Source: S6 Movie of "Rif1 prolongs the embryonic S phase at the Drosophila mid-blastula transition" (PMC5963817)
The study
The authors use live imaging of early Drosophila melanogaster embryos, whose nuclei divide rapidly and in synchrony without cell membranes, to study the protein Rif1 and the timing of DNA replication as the cell cycle changes in development.

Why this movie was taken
To follow Rif1 together with one specific repetitive DNA sequence, the 1.686 satellite, found at four loci, one on each side of the centromeres of chromosomes 2 and 3. The embryo carries Rif1 tagged with EGFP at its own gene (green) and was injected with purified mCherry-labelled TALE-light protein that binds the 1.686 repeat (magenta). Where the two signals coincide, the colour is white. The appearance of the TALE-light spots is used as an indirect readout of the state of this DNA, including its replication. One merged panel, nuclear cycle 13. Z stacks were taken every 20 s with a 100x oil objective; images in the paper are generally z projections. The red clock (h:min:s) runs from 0 to about 17 min 11 s. No scale bar is visible in the supplied frames.

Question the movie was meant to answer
How does Rif1 signal at the 1.686 repeat relate in time, if at all, to changes in that repeat during the cell cycle?

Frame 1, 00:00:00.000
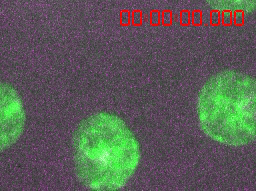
These nuclei share one cytoplasm in the syncytial embryo, with no membranes between them, and cycle almost in step on maternally supplied proteins. In flies, the earliest S phases last only a few minutes. By cycle 13, S phase is longer, partly because some satellite DNA begins to replicate after the rest of the genome. In other work, Rif1 binds chromatin and recruits protein phosphatase 1, which opposes the kinases that activate replication origins (PMC9245680), so Rif1 bound to a satellite could hold back its replication. The experiment follows Rif1-EGFP against TALE-light on the 1.686 repeats flanking the centromeres of chromosomes 2 and 3, to ask whether Rif1 comes and goes before, during or after changes in that DNA.

The nuclei are now rounded, with smooth outlines and Rif1 concentrated well above the cytoplasm, so they look like interphase nuclei with intact import; no condensed or separating chromosomes are evident. Rif1 is uneven, with broad, patchy enrichments rather than sharp foci. TALE-light is mostly dispersed, with a hazy patch in the central nucleus and a fainter, broader one in its neighbour, so discrete 1.686 loci are not yet resolved. This frame alone cannot say whether replication has begun, or exactly where in interphase the nuclei are.

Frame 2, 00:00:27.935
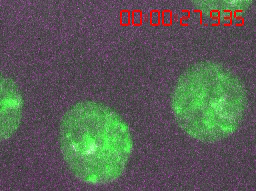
The nuclei remain in interphase: each still holds Rif1 behind a smooth boundary, and no chromosomes have condensed. They look marginally larger, which would fit continued import and swelling, but the difference is too small to rely on. Their shared displacement probably reflects movement of the common cytoplasm or the embryo.

Within the central nucleus, Rif1 now stands out more clearly as compact patches, some in the interior and others at the nuclear edge. The TALE-light overlap there has sharpened from one haze into two neighbouring spots, suggesting that some 1.686 DNA lies with or beside Rif1-rich chromatin. Many Rif1 patches lack visible TALE-light, as expected if Rif1 also occupies other satellites.

The nucleus beside it keeps a broader TALE-light overlap and more patchy Rif1, so the two are not changing in perfect step. Rif1 has dimmed by about the same fraction in both, which fits bleaching better than a biological difference. Chromatin rotating through the imaged depth could also sharpen spots, and neither Rif1 loading nor replication can be inferred from this step.

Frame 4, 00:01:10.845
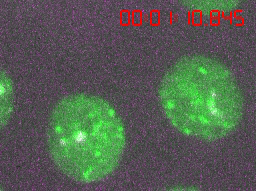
The nuclei are sorting Rif1 from broad chromatin patches into discrete foci, now in both well-seen nuclei, so the neighbour that lagged has followed. Compact Rif1 spots stand out at the nuclear edge and in the interior, against a more even nucleoplasm. Probably Rif1 is leaving most of the genome while staying on, or loading onto, satellite blocks; compaction of those blocks could add to the effect.

The 1.686 DNA has become clearer too. TALE-light marks one strong and one weaker focus in the central nucleus, and two spots linked by a fainter stretch in its neighbour, all overlapping or touching Rif1. Fewer spots than expected could mean that loci cluster or lie outside the imaged depth.

Both nuclei are now measurably larger, supporting the swelling suspected earlier and fitting early interphase. In other work, S phase starts almost immediately after mitosis at this stage, so bulk replication may be under way, but nothing here shows 1.686 replicating.

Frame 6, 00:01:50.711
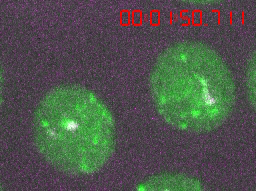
The nuclei keep Rif1 on selected chromatin blocks through early interphase while the rest of the nucleoplasm becomes more even. This continues the sorting seen earlier, probably as Rif1 leaves the bulk genome. The nucleoplasm is also a little dimmer, but release from chromatin would leave Rif1 inside the nucleus; bleaching and dilution into the enlarging nuclei explain that dimming better.

The Rif1-bound chromatin extends beyond 1.686. In the central nucleus, the strong TALE-light focus now has a Rif1-rich, TALE-light-poor lobe on one side, and in the neighbour a Rif1 streak runs into a TALE-light focus at one end. Probably the 1.686 arrays sit beside other Rif1-binding repeats in the same pericentric heterochromatin, and those domains are becoming easier to resolve as they compact or turn.

The weaker locus in the central nucleus has become diffuse, with little Rif1 left over it. That could be early release or poor loading, but a shift in depth would look similar. The strong locus keeps its Rif1, and nothing here shows that 1.686 has begun replicating.

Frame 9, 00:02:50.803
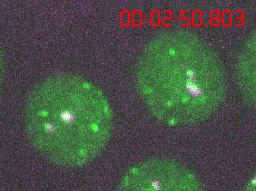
The nuclei are packing Rif1-bound satellite chromatin into tighter foci, which stand out more sharply as nucleoplasmic Rif1 fades, probably largely by bleaching and by dilution into the growing nuclei. In the neighbour, the Rif1 streak has shortened and resolved into a small and a large focus, both carrying TALE-light; probably an extended stretch of pericentric heterochromatin compacted, although rotation could contribute. In the central nucleus, the Rif1-rich lobe has drawn into the strong 1.686 focus. The weaker locus has sharpened again with Rif1 over it, which makes early release there less likely.

1.686 DNA now shows more TALE-light relative to Rif1 at the margins of several foci. Bound TALE-light has nearly doubled in each nucleus since 1:10, while Rif1 at the strong loci has risen further above the nucleoplasm. The shift therefore reflects TALE-light still accumulating on the repeat, perhaps helped by compaction, rather than Rif1 leaving. Brightening of TALE-light at this stage is thus no sign of replication. Rif1 foci lacking TALE-light persist, so there is no clear release yet.

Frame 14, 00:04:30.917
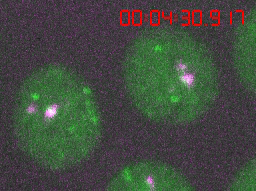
The nuclei are now losing Rif1 from their satellite foci at different times, which suggests local control of release. In the central nucleus, the bright interior focus lacking TALE-light has dropped to less than half its earlier contrast but is still visible, while foci at the nuclear edge and beside the weaker 1.686 locus persist. The neighbour also loses several foci but keeps others. Bleaching alone should dim them all alike, though small foci also come and go as they move in depth.

At 1.686, TALE-light now outweighs Rif1. The weaker locus in the central nucleus has little Rif1 left in the last two time points. The neighbour's strong locus has lost about a quarter of its Rif1 contrast since 3:50. The central nucleus's strong locus keeps a core as enriched as at 3:50, so release there has not visibly begun. Bound TALE-light has risen by roughly half since 2:50 and then levelled off, so not all of the shift is Rif1 loss.

Probably rising S-phase kinase activity is displacing Rif1 and its phosphatase, freeing each satellite's origins to fire in turn, as shown for cycle 14 in other work (PMC9245680). The 1.686 foci have not clearly changed structure, so replication there remains unshown.

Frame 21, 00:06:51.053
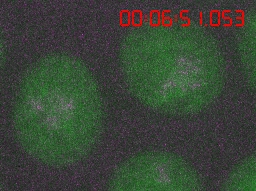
The nuclei have cleared Rif1 from their satellites, and the 1.686 DNA has opened up with a delay. At the strong loci, Rif1 contrast falls to half its peak by about 4:50 in the neighbour and 5:10 in the central nucleus. TALE-light peak brightness halves roughly 55 s later in each. A Rif1 remnant is still present as the repeat starts to loosen, at about 5:11–5:31, and is lost by about 6:10. TALE-light spreads into irregular, partly ring-like strands and is a faint, broad haze by 6:51. The partly visible nucleus below loosens similarly.

The TALE-light area grows by about two-thirds while its summed signal falls by only about a fifth, so the repeat mainly decompacts, with some loss of binding or bleaching. This order fits Rif1 release freeing late origins, with forks then unpacking the repeat and displacing some TALE-light. Replication remains inferred, because decompaction without synthesis could look alike.

Rif1 foci lacking TALE-light last until about 5:31 in both nuclei, after Rif1 at the strong 1.686 loci has halved, supporting locus-by-locus release. Rif1 stays nuclear and becomes nearly even, arguing against bleaching or wholesale destruction; released protein probably joins the nucleoplasmic pool. The smooth nuclear boundaries show that mitosis has not begun.

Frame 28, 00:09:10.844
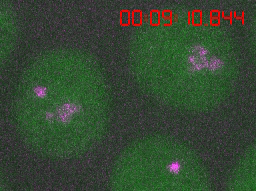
The nuclei are repackaging their 1.686 DNA while Rif1 stays off it, so the loosened state was transient. Bound TALE-light is lowest at about 7:30, recovers from 7:50 and shows as brighter strands from about 8:10. The partly visible nucleus leads, drawing its locus into a compact, intense focus by 8:51. The isolated locus in the central nucleus has tightened by 9:10, but the larger group beside it, and the group in the neighbour, are still open, partly ring-like clusters. Loci thus seem to recover on their own schedules, even within one nucleus.

In the two well-seen nuclei, TALE-light gains about 60–70% between 7:30 and 9:10 while its overall area hardly changes, so compaction alone does not explain the brightening. Probably these arrays are finishing replication and folding back into heterochromatin, with doubled binding sites adding to the gain. TALE-light rebinding to unreplicated DNA could do the same, and early mitotic condensation could contribute, so replication is still inferred. A compact locus without local Rif1 enrichment shows that a dense focus does not require Rif1 accumulation there.

Nucleoplasmic Rif1 is even but dimmer. Bleaching, turnover or dilution could explain this; the smooth nuclear boundaries argue against mitotic breakdown.

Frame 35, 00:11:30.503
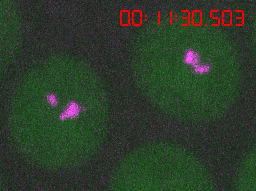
The nuclei have finished refolding most of their visible 1.686 DNA, and the loci that lagged have caught up. The large group in the central nucleus and the open, ring-like group in its neighbour draw together and brighten mainly between 9:10 and about 10:10, then mostly change shape. The isolated locus, already compact, gains least, which favours local completion over a nucleus-wide rise in TALE-light binding. Bound TALE-light plateaus at about twice its minimum at 7:30, and about one and a half times its level before loosening. Probably late forks have finished, leaving about twice as many binding sites in denser chromatin, though bleaching, rebinding and early mitotic condensation make that ratio an imperfect copy count.

The neighbour's mass resolves into two touching lobes by 11:30. These are probably neighbouring loci, separated by movement or rotation; sister separation is unlikely inside an intact nucleus.

Rif1 does not return to the compact 1.686 DNA, so refolding alone does not recruit it. Its nucleoplasmic pool dims further, but remains above the cytoplasm within smooth boundaries, so the nuclei still appear to be in interphase or at most early prophase.

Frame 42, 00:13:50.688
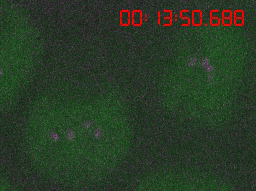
The nuclei have entered mitosis and pass into prometaphase, pulling their clustered 1.686 loci apart as individual chromosomes condense. In the central nucleus, the larger mass stretches by 12:10 and resolves into three foci by 12:50, giving four with the isolated locus. The neighbour's mass splits in two by 12:30 and into about four by 13:31. Four foci fit two homologs each of chromosomes 2 and 3, with the arrays flanking each centromere unresolved; paired homologs with separate arms are a less likely alternative. By 13:50 the central nucleus's foci lie roughly in a row, probably congressing toward a metaphase plate; no sister separation is evident.

TALE-light on the foci falls by about 80% between 12:30 and 13:50. The fade starts while Rif1's boundary is still smooth, and TALE-light was never richer in the nucleoplasm than in the cytoplasm, so an escaping nuclear pool is unlikely. Probably TALE-light binds mitotic chromatin more weakly. The nucleus at the field's edge fades about 20 s later, arguing against bleaching and suggesting a slight mitotic lag.

From about 13:10, Rif1's boundary gives way first at local gaps, in the central nucleus on a side facing the row of foci. Probably the nuclear envelope opens over a spindle pole. Rif1 shows no enrichment on the condensing 1.686 DNA, so mitotic compaction does not recruit it either.

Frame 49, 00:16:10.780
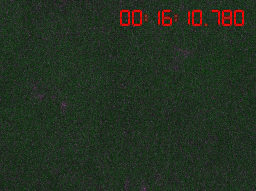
The nuclei have advanced further into mitosis, and their Rif1 is mixing with the shared cytoplasm. Its nuclear excess falls over about a minute and a half and is essentially gone by 15:30, while the cytoplasm between nuclei becomes slightly richer in Rif1. That favours escape through a permeable nuclear envelope over destruction or bleaching alone, although these could contribute.

The chromosomes still carry TALE-light on their 1.686 arrays, so the repeat remains recognisable after Rif1 has dispersed. In one nucleus the foci keep a roughly linear order through 15:30, fitting chromosomes held near a spindle equator. In the other they converge by 14:30 and then rearrange between a line and a tight cluster, probably as spindle forces reorient them. By 16:10 the foci are fainter and partly spread. This could be early anaphase, but no paired sister sets move apart, so movement out of depth or weaker binding is equally possible.

Rif1 shows no accumulation on these mitotic arrays.

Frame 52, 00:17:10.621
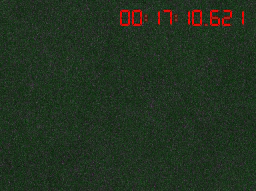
The chromosomes are still in mitosis, and the TALE-light on their 1.686 arrays falls almost to background. In both nuclei only faint, elongated patches remain at 16:30, and these are barely distinguishable from noise by 17:10. The patches could be arrays drawn out in anaphase, but no matched sister sets can be followed apart, so segregation is not shown. Movement out of the imaged depth, weaker TALE-light binding and bleaching could each explain the loss; the DNA itself need not have changed.

Rif1 stays evenly dispersed through the shared cytoplasm, with no nuclear excess and no foci. Nuclei have therefore not visibly resumed importing it, and the movie ends before any reloading in cycle 14.

Across the cycle, Rif1 occupied compact 1.686 DNA early, left locus by locus, and the repeat then loosened and refolded without it. That order fits Rif1 delaying late replication, but this movie shows timing only, not causation or DNA synthesis.

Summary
Syncytial nuclei share cytoplasm and cycle almost in step. In other work, Rif1 recruits protein phosphatase 1, which opposes origin-activating kinases (PMC9245680), so Rif1 bound to a satellite could delay its replication. Here, early interphase nuclei (0:00–2:50) sort patchy Rif1 into compact foci, some overlapping TALE-light on 1.686 and others on chromatin without visible TALE-light. TALE-light accumulates on 1.686 until about 4:11. From about 2:50 to 5:50 foci lose Rif1 at different times; at the strong 1.686 loci it halves by about 4:50–5:10. The repeat then loosens, spreading over about two-thirds more area by 6:51 while bound TALE-light falls by only about a fifth. From about 7:50 to 10:10 TALE-light recovers to about twice its minimum and gathers into compact masses without Rif1, probably replicated and refolded heterochromatin. The 1.686 loci separate into about four foci per nucleus by 12:50 and 13:31, probably on condensing chromosomes. TALE-light falls by about 80% from 12:30 to 13:50. Nuclear Rif1 breaches its boundary locally from 13:10 and has mixed with the cytoplasm by 15:30, fitting a permeable mitotic envelope. TALE-light is almost at background by 17:10; sister segregation and Rif1 reloading are not seen.

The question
The movie answers the timing question clearly, in the few nuclei shown, but the replication question only partly. Rif1 occupies compact 1.686 DNA first (1:50), then falls before the repeat opens: in both well-seen nuclei, Rif1 at the strong locus halves roughly 55 s before TALE-light peak brightness does, sampled every 20 s. The two events overlap, since a Rif1 remnant is present as loosening starts (5:11–5:31) and is lost by about 6:10. The repeat recovers and recompacts without Rif1 (7:50–11:30), and Rif1 does not return to it during mitosis. This fits Rif1 holding back late replication. However, TALE-light reports DNA indirectly: it also brightens while loading in early interphase and fades in mitosis, so decompaction or altered binding could contribute. Nothing was perturbed to show causation.

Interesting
1. Rif1 leaves foci at different times, even within one nucleus, and foci lacking TALE-light outlast most of the Rif1 at 1.686 in both well-seen nuclei. Satellites may have their own release thresholds. Fairly sure of staggering, although small foci also move in depth; unsure of cause; test with TALE-lights for other repeats plus PCNA, while tuning Cdk or Cdc7 activity.

2. Compact 1.686 masses at 11:30 lack Rif1 enrichment, although compact DNA carried it at 1:50. Compaction alone is therefore insufficient for binding; late-cycle kinase activity may block reloading. Sure of the absence, unsure of the mechanism; test with phosphosite-mutant Rif1 or Cdk inhibition after refolding.

3. The 1.686 loci cluster in interphase and resolve into about four foci in two nuclei, by 12:50 and 13:31. Heterochromatin from different chromosomes may associate until condensation pulls it apart. Moderately sure, since depth projection can mimic clustering; test with full 3D tracking, chromosome-specific probes and condensin depletion.

